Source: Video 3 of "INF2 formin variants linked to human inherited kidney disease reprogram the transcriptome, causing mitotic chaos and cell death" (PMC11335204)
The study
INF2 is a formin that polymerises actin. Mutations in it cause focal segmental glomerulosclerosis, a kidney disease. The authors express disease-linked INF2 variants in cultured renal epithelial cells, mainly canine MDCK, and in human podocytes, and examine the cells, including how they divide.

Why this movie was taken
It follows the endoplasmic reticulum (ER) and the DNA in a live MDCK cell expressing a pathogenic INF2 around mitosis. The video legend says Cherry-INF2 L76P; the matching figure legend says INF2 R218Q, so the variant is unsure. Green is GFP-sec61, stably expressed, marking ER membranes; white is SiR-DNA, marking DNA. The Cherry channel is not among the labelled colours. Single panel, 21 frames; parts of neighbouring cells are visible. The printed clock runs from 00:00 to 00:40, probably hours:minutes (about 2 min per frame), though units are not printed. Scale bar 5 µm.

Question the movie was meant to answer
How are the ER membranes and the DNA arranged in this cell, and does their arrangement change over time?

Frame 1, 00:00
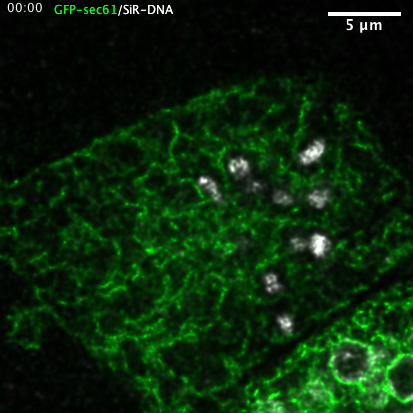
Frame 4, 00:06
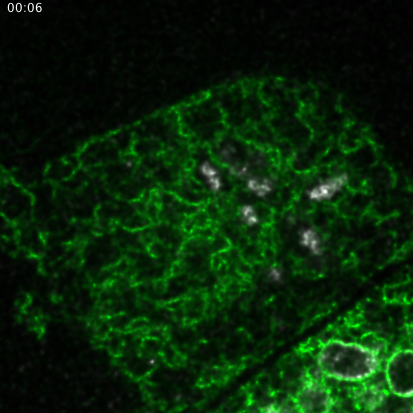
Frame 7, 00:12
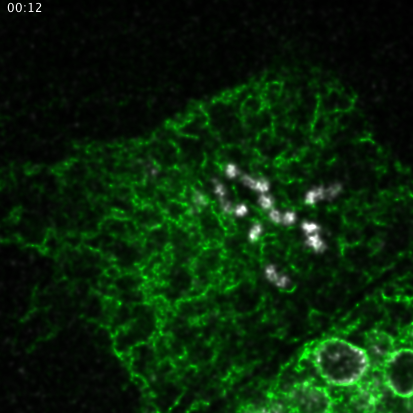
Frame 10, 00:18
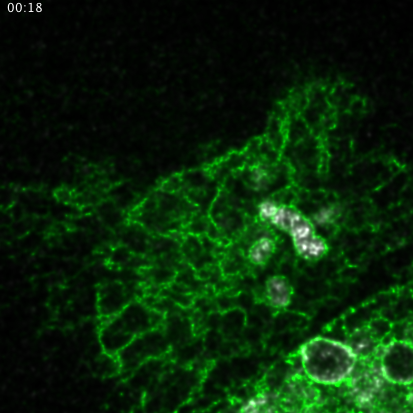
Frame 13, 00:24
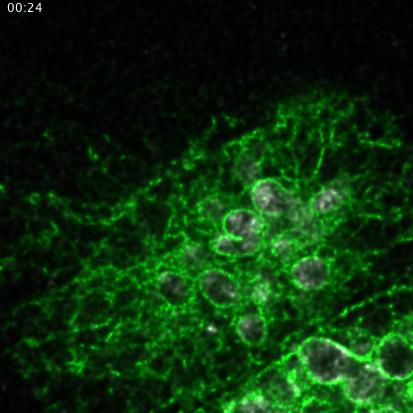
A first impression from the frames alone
A short, local sister separation may be hidden inside the disordered mitosis. Seen: at 00:08 the clumps are compact bars. At 00:10 part of the group opens into a ring around an ER-poor gap. At 00:12 a short row runs beside the long oblique row, about 2 µm from it by eye, and an outlying clump has become two dots about 1 µm apart. Chromatin then draws together at 00:14 and has sec61 rims at 00:16. Known: anaphase normally precedes envelope reassembly by minutes, and in multipolar anaphase chromatids from adjacent plates can converge on one shared pole. Inference: the cell may have run several small anaphases at once, with groups from neighbouring plates then gathering at shared poles. That is a different failure from exit without segregation, and it would give each nucleus a random chromosome set. Chromosomes passing through the section could imitate paired rows.

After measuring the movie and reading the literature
Paired chromosome rows predate the supposed separation
In the one cell filmed here, the paired chromosome rows that looked like a brief splitting were already present minutes earlier and did not move apart in the filmed plane, although one other cell in the same study clearly splits two chromosome groups at once and then forms several nuclei.

Whether sister chromatids separated in this cell cannot be settled: the film is one plane every 2 min, without kinetochores, tubulin or a separase sensor. What can be tested is whether the cited clues are new events. In this one cell they are not convincing ones.

Cells with disease-linked INF2 build multipolar spindles, admit ER into the spindle and form many nuclei. The reader saw a ring at 00:10, paired rows at 00:12 and a clump becoming two dots. The shapes are there. But the ring's left wall, later part of the short row, matches by position a bar visible since 00:00. A single pair test finds it beside a parallel neighbour in 4 of frames 1-7, three of them before the ring, and not in the ring frame itself; the edge gap does not widen. The clump does resolve into two dots at 00:08, in the reader's favour, but they reach only 1.16 µm, close by 00:18 and seem to finish in one membrane-bound body. DNA draws together from the first frame. In-plane DNA halves and doubles around 00:06-00:10, so passage through focus is a sufficient source. Bar width had suggested no thinning, but it also misses a visible anaphase and is withdrawn.

That visible anaphase is in Video 1. In its lower cell, two chromosome groups with ER between them split sideways at 00:18, and by 00:20 the halves have met at two shared poles. The DNA axis turns from 60° to 152°, and separation grows from 8.7 to 13.0 µm by 00:24. Rims and a furrow follow, and both daughters become multinucleated. The upper cell does not split in 50 min, though its groups drift from about 6 to 10 µm apart without turning, so the count is 1 of 2 and widening alone is not diagnostic. In the main movie the axis does not turn and separation falls from 5.1 to 2.4 µm. The wt cell divides normally.

Exit without segregation is not proven. The Video 1 split fills a single frame and could be missed if tilted; rims at 00:16 and edge indentation fit either route.

The paper reports few anaphases and ER packaging, and its stills skip both intervals. I found no passage on sister separation; Fig. S3A shows kinetochores only in fixed cells. Partial sister separation in multipolar mitosis is known (PMC2289843), as are pole coalescence (PMC2719800) and ER-wrapped chromosomes forming micronuclei (PMC9066052). What remains is one Video 1 cell that became multinucleated after segregating.

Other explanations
(a) True local anaphases, partly out of plane: about 35-40% that some sister separation occurred somewhere in this cell (overlaps with the best explanation, which concerns only the named clues). For: rims at 00:16 and edge indentation at about 00:14-00:20 fit an anaphase near 00:10, as Video 1 goes from split (00:18) to rims and furrow (00:22-00:24) in 4-6 min. Against: the clues cited predate it or fail to widen.
(b) Exit without sister separation (slippage): similar or slightly higher. For: only convergence is seen in plane. Against: nothing measures separase, cyclin or kinetochores; the width test is void; rims and indentation do not discriminate.
(c) Drift, splices or repeated frames: unlikely; frame differences 8.3-10.4 in frames 1-12, neighbour drift at most about 7 px per frame.
(d) Saturation producing beads: minor, at most 92 saturated pixels.

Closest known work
Nearest: PMC2289843 (opened): multipolar cancer-cell mitoses reach anaphase with cyclin B loss but incomplete separase cycle; some sisters separate, others do not; near-random distribution. Same as the reader's inference; differs in cells and in lacking ER imaging.
PMC2719800 (opened): multipolar prometaphases mostly coalesce before anaphase; 40-67% of CIN cells with multipolar segregation fail cytokinesis.
PMC9066052 (opened): ER-ensheathed misaligned chromosomes are missegregated and form micronuclei after anaphase.
PMC4562906 and PMC5575028 (abstracts only): slippage with multinucleation; tripolar genome partition.
Left as new: only that, in one INF2 L76P cell, two groups with ER between them divide together and their halves join at shared poles before multinucleation.

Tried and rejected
Bar width: FWHM unchanged in the main movie, but the positive control failed, so withdrawn; the minor-axis shrinkage in a check is likewise not used. Rim timing: a DNA speck with sec61 at 00:12 (rim/reference 1.96) resembles ones in dense ER at 00:04 (1.52) and 00:10 (1.61), so not used. Video 1 Rg is noisy because of the neighbouring cell; replaced by two-cluster axis and separation. At 00:18 in Video 1 the two-cluster fit still reads the old axis (60°, 6.0 µm), so growth is quoted from 00:20; the four arcs are a visual reading, and thresholding gave six pieces. Wt plate fragmented under threshold.

